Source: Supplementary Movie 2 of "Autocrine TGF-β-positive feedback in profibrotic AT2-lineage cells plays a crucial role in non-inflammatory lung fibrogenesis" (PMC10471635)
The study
The authors culture mouse and human alveolar organoids, grown from alveolar type II (AT2) epithelial cells without feeder cells, and combine them with lung fibroblasts to study how damaged epithelium and fibroblasts communicate when immune cells are absent.

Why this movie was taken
It is part of setting up the co-culture assay. Mouse organoids were exposed to bleomycin (a DNA-damaging drug; 100 µM for 24 h in the methods), then co-cultured with untreated primary lung fibroblasts from Acta2-DsRed mice. DsRed reports Acta2 (alpha-smooth muscle actin) expression, used as a sign of myofibroblast differentiation; it appears yellow-orange over a transmitted-light image. Single panel; the organoids in Matrigel are at upper left, with fibroblasts cultured around the gel. Supplementary Movie 1 is the matching co-culture with control organoids. One image every 1.5 h until 72 h; the printed clock runs from 3.0 h to 72.0 h. No scale bar is visible.

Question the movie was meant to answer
Does DsRed fluorescence in the fibroblasts change during co-culture with bleomycin-treated organoids, and if so when and where?

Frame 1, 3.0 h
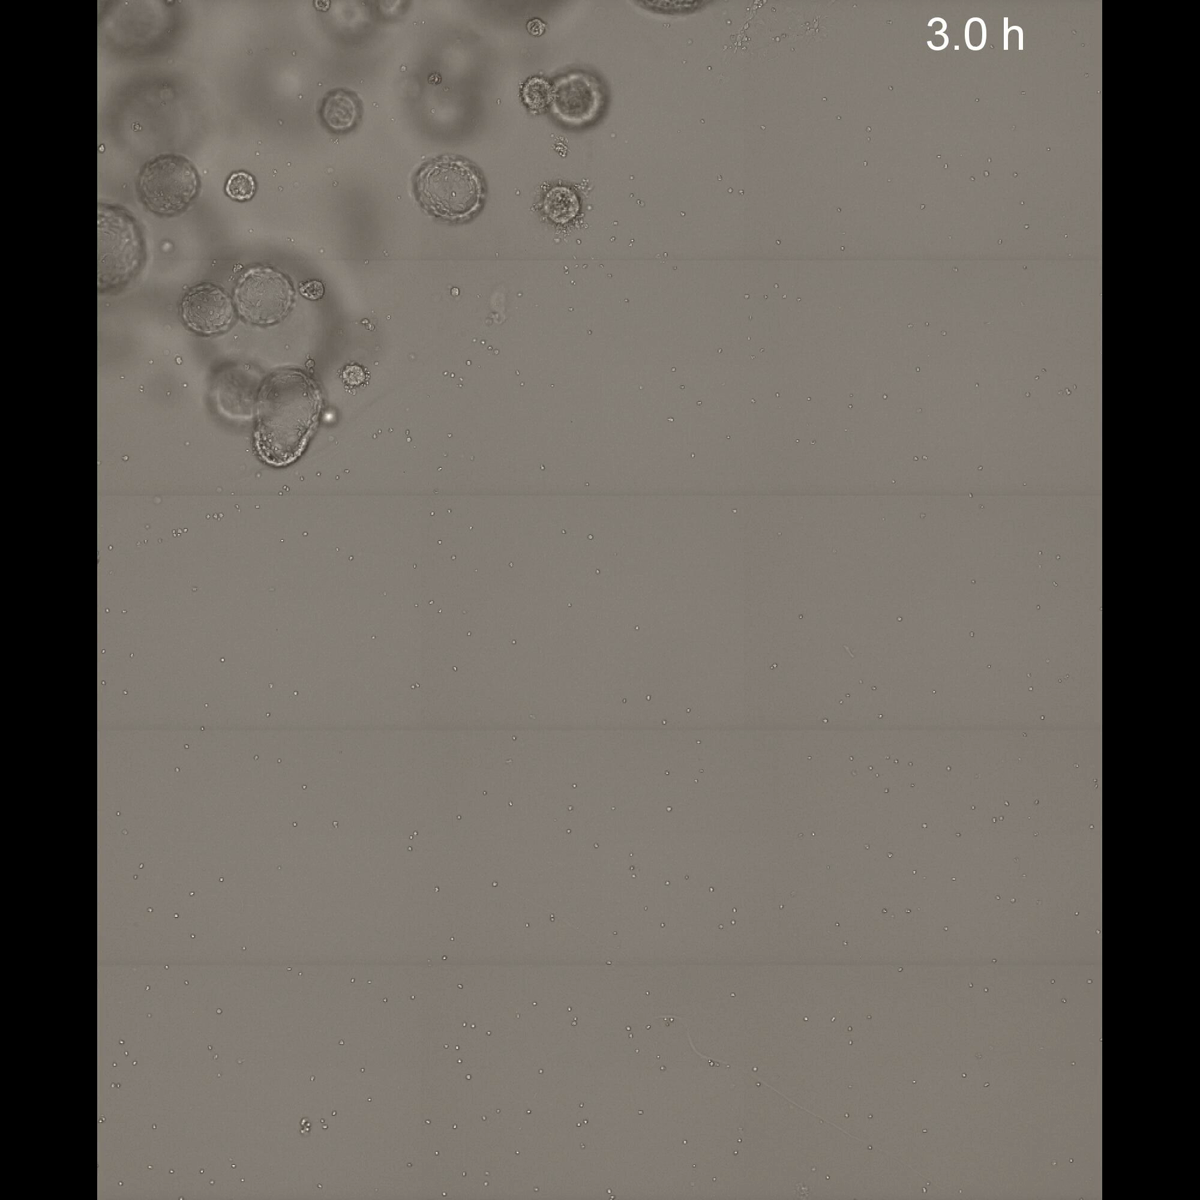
Two partners of the alveolar wall are being put back together here without immune cells: AT2-derived epithelium, grown as organoids in Matrigel, and primary lung fibroblasts on the surface around the gel. In the lung, AT2 cells make surfactant and act as progenitors for the alveolar lining, while neighbouring fibroblasts maintain matrix and exchange growth factors with them. After injury, epithelial signals such as TGF-β activation can push fibroblasts toward contractile, matrix-producing myofibroblasts, which raise Acta2. Only the epithelium received bleomycin, whose DNA breaks can lead to arrest, senescence or death, so the experiment asks whether damaged epithelium alone alters Acta2-DsRed in untreated fibroblasts.

At 3 h the larger organoids still hold together as rounded cysts, with a cellular wall that appears to enclose a lumen. A few small ones are ragged and ringed by loose cells or fragments, which fits shedding or death after bleomycin, though handling could do the same. The fibroblasts are probably the small, bright, rounded bodies scattered singly around the gel; almost none has visibly spread, as expected soon after seeding. No DsRed is detectable, so this is a baseline without visible reporter, before adhesion and spreading, which can themselves promote Acta2 expression.

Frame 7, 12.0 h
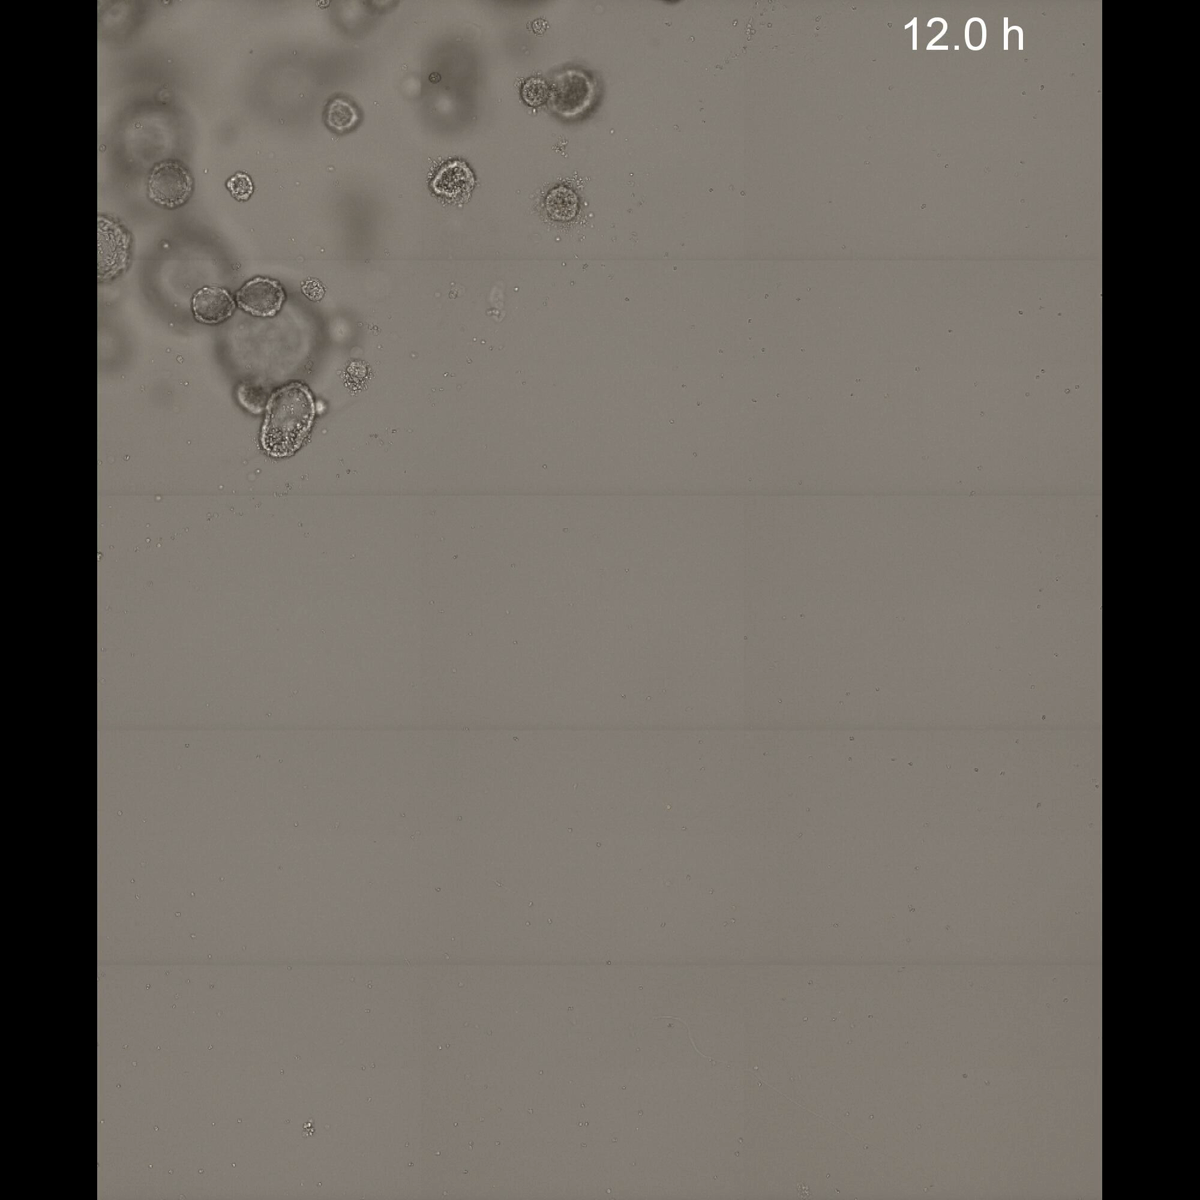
The damaged epithelium is losing its inflated cyst form. Several organoids shrink, and the rounded cyst near the gel's outer edge goes furthest: it narrows from 4.5 h, drops sharply by 7.5 h, then crumples into a compact, irregular body with loose fragments around it. Its diameter falls by roughly a third, too fast for cell loss alone, so it probably lost lumen fluid through failing junctions or altered ion transport. The touching pair and the elongated organoid contract more gradually and keep a continuous, thicker-looking wall, as expected when an epithelium relaxes around a smaller lumen; the large cyst behind them narrows by about a fifth. Two small organoids loosen into granular clusters, which fits death after bleomycin. In the matching control co-culture, measurable cysts also shrink over these hours, but by no more than about a sixth, and none crumples. Shrinkage is therefore partly shared, perhaps from medium change or co-culture, while early collapse appears only after bleomycin in these few organoids.

Most fibroblasts have lost their bright, rounded look, probably by attaching and flattening, though their outlines are too faint to exclude focus drift or detachment. No clear DsRed has appeared, so epithelial collapse precedes any detectable Acta2 reporter response.

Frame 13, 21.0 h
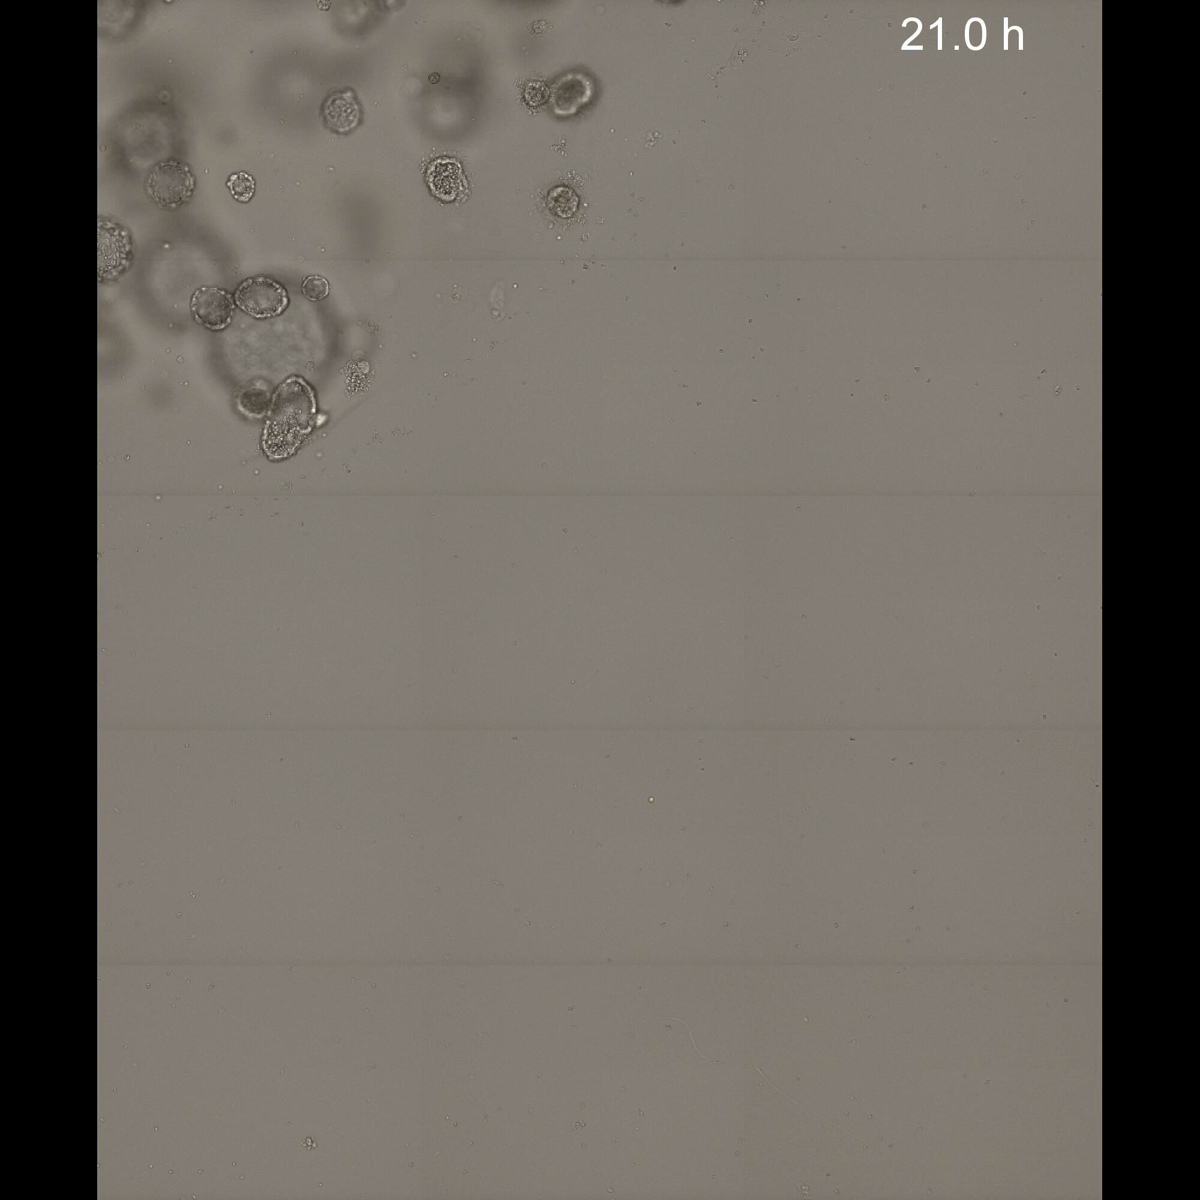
The epithelium has moved from collapse to reorganisation, and some of it is recovering. The crumpled organoid rounds up into a compact body with a continuous-looking rim around granular contents, and the small loosened cluster beside the touching pair draws into a smooth cyst by about 15-16.5 h and stays so. At least one cluster that looked to be dying thus had enough living cells to rebuild junctions and cortical tension, while the other, nearer the elongated organoid, remains granular and is probably dying. The large cyst behind the touching pair widens again by about a third, and a rounded organoid deeper in the gel begins to enlarge, so some epithelium probably resumes fluid transport into its lumen. The elongated organoid folds inward on one flank, leaving a clearer lobe and a granular one, perhaps from partial lumen loss or local contraction. Bleomycin injury is therefore uneven between neighbours.

At that flank, a bright rounded body of uncertain identity looks more pointed by 21 h. The faint straight line beside it follows the gel margin and has been there since 3 h, so it is probably the gel edge and is no evidence of a fibroblast spreading. DsRed remains undetectable, so 18 h of further co-culture has not produced visible Acta2 reporter.

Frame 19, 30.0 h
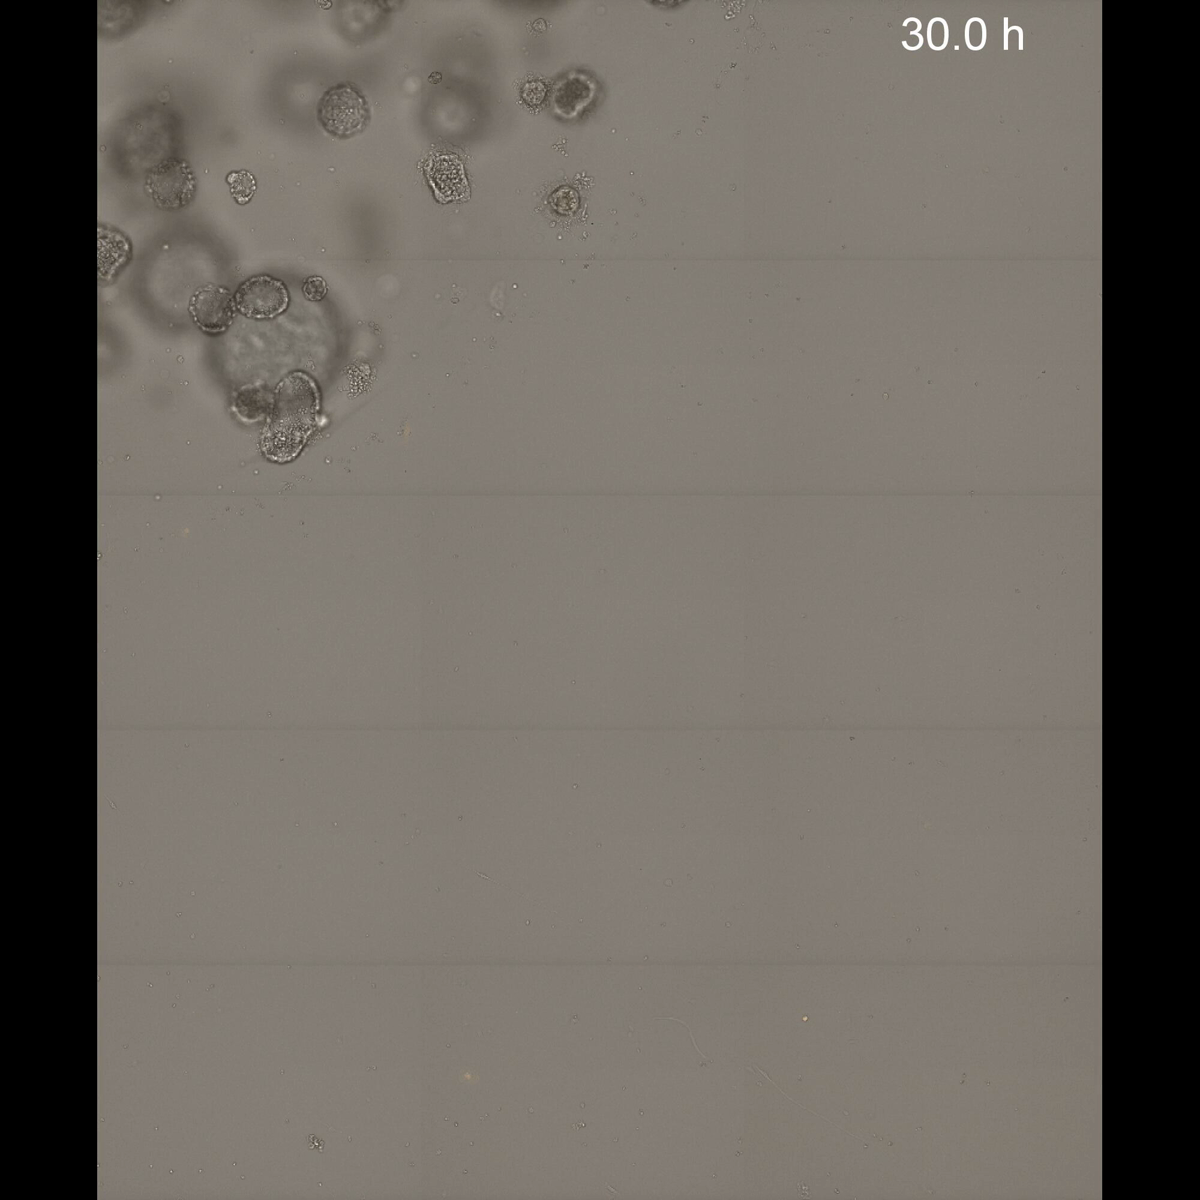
Some fibroblasts now appear to be switching on Acta2. Faint DsRed emerges late, at about 27-30 h: one weak patch lies just outside the gel beyond the elongated organoid, another a little farther away, and at least two are far from any organoid. One of the distant signals is only a compact spot, present from about 24 h, and may be a dying cell or debris. DsRed must be transcribed, translated and matured, so promoter activation probably began hours earlier. This scatter does not favour a signal acting only by contact. The control co-culture shows its first faint positive cells at about the same time, so switching on does not require bleomycin injury; adhesion to stiff plastic, serum or factors from uninjured epithelium could start it.

The epithelium continues to diverge. A rounded organoid deeper in the gel keeps widening, by about 15%, and the large cyst behind the touching pair is still expanding, probably through lumen refilling or growth, while the organoid at the gel's far side crumples abruptly by 30 h, probably losing lumen fluid. The recovered small cyst shrinks and darkens, so its recovery may not last. The bright body beside the elongated organoid neither spreads nor moves, unlike an adhering fibroblast.

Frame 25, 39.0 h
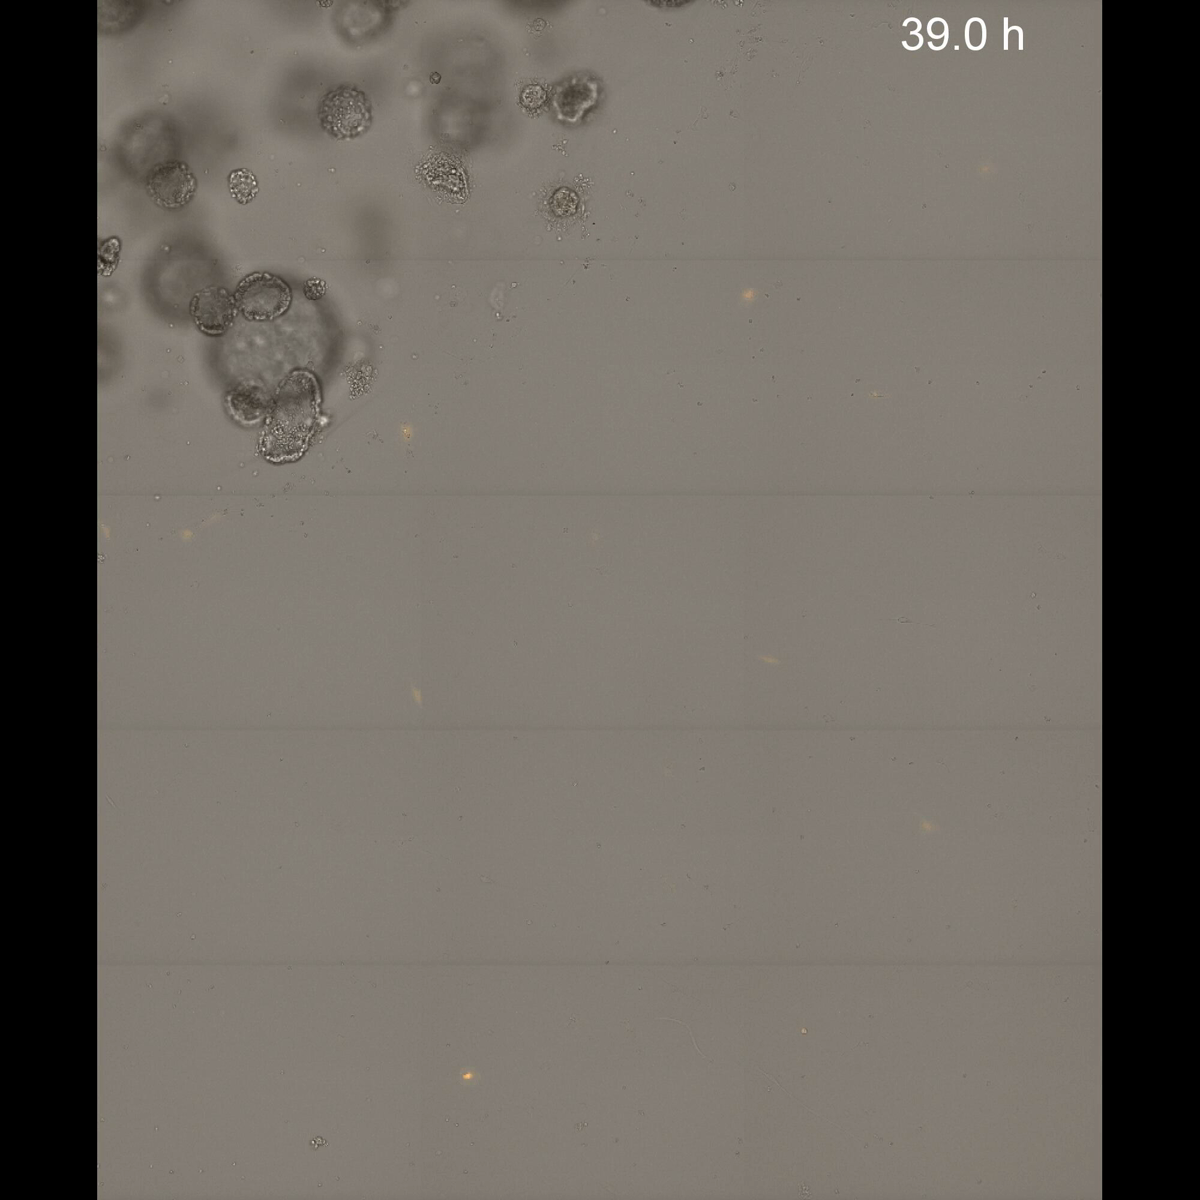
Acta2 induction is now spreading through the fibroblast population. The few faint DsRed cells at 30 h become roughly ten by 39 h, and most new ones appear after about 34 h in scattered places. Earlier positives mostly brighten in place, as expected if reporter accumulates within each cell, and several are spindle-shaped, which fits adherent fibroblasts. The staggered onset suggests that cells cross a threshold individually. The brightest cell is among the farthest from the organoids, so no proximity gradient is apparent. A diffusible epithelial signal could mix throughout the medium, but culture-induced activation would look the same. One compact distant spot fades, so it may be a dying cell or debris.

The epithelium keeps failing unevenly. One granular organoid folds into an angular wedge by about 34.5 h, another at the edge of view shrinks, and a large cyst deep in the gel contracts, probably by losing lumen fluid. A small irregular organoid nearby instead rounds up, showing that some cells still maintain adhesion and tension.

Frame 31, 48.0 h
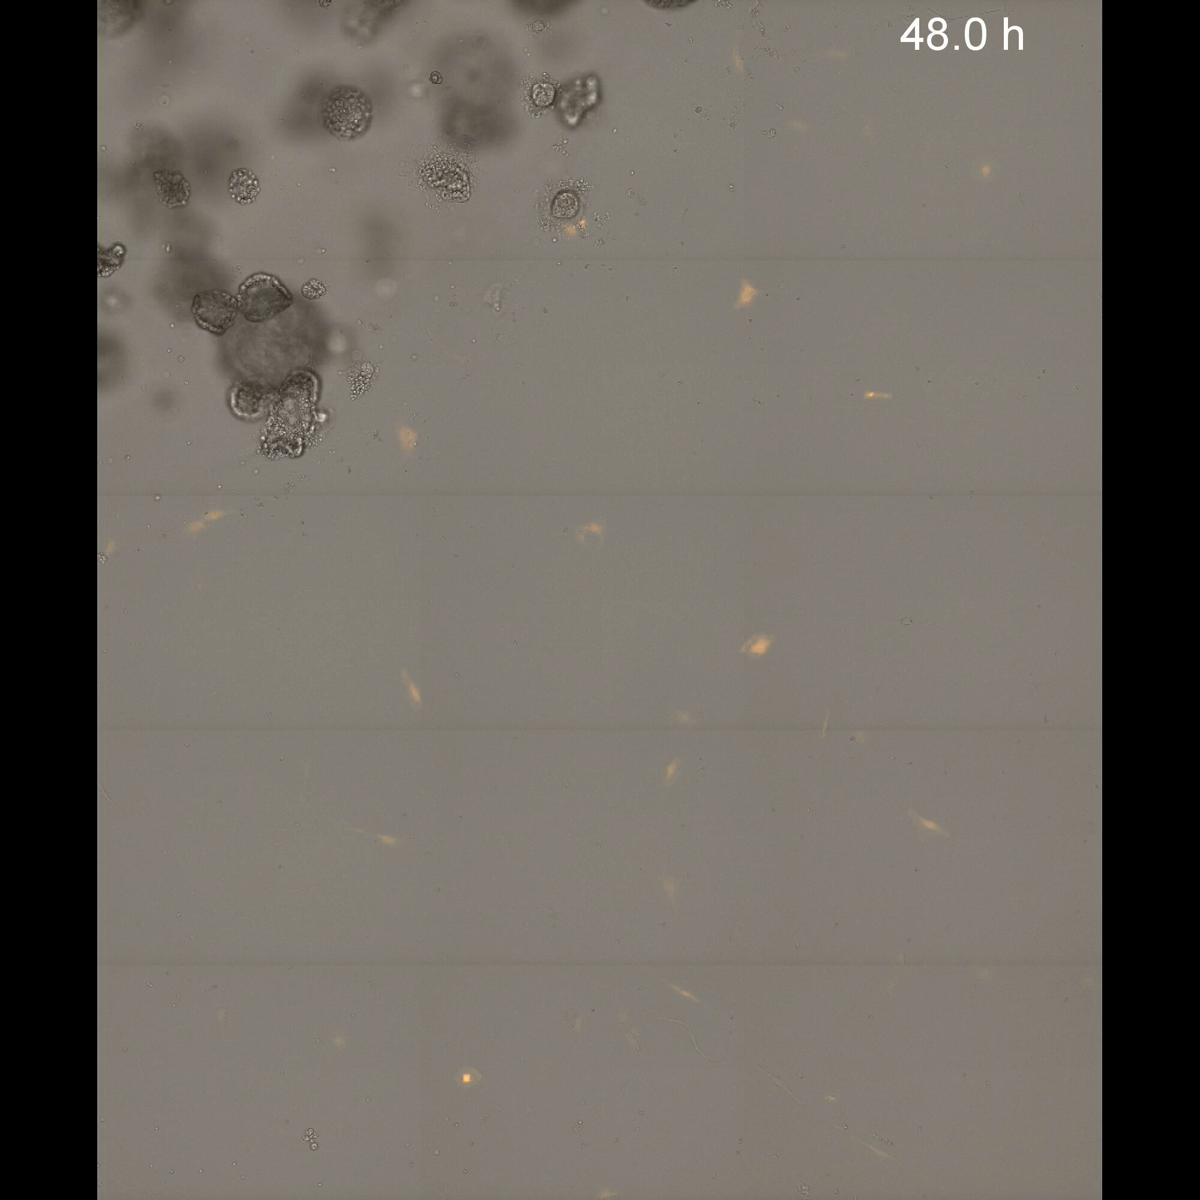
Acta2 induction is accelerating, both in the number of fibroblasts responding and in reporter per cell. About ten DsRed-positive cells at 39 h become roughly 20-25 by 48 h, with most newcomers appearing after about 45 h, and total reporter rises about fivefold. Earlier positives brighten and show long spindles or broad, angular bodies, as expected of adherent fibroblasts becoming myofibroblasts. Because DsRed is long-lived, accumulation also contributes, and the reporter cannot show whether contractile stress fibres have formed. The control co-culture has by now only about half as much total reporter, with a similar number of positive cells, so bleomycin-treated organoids may be strengthening the response more than starting it.

DsRed now appears beside an organoid for the first time, at about 45 h, against the debris-ringed one near the gel's outer edge. Most new positives are still far away, so contact is not required. The brightest distant signal keeps a compact core, making it a poor guide to typical activation.

Epithelial failure continues alongside: the cyst that was contracting deep in the gel loses its clear lumen by 42 h, another crumples by 46.5-48 h, the elongated organoid's lower end frays into granules, and one of the touching pair becomes pointed. The large cyst behind them now darkens and narrows, reversing its earlier swelling. The debris-ringed organoid instead keeps a distinct rounded rim, so some epithelium persists.

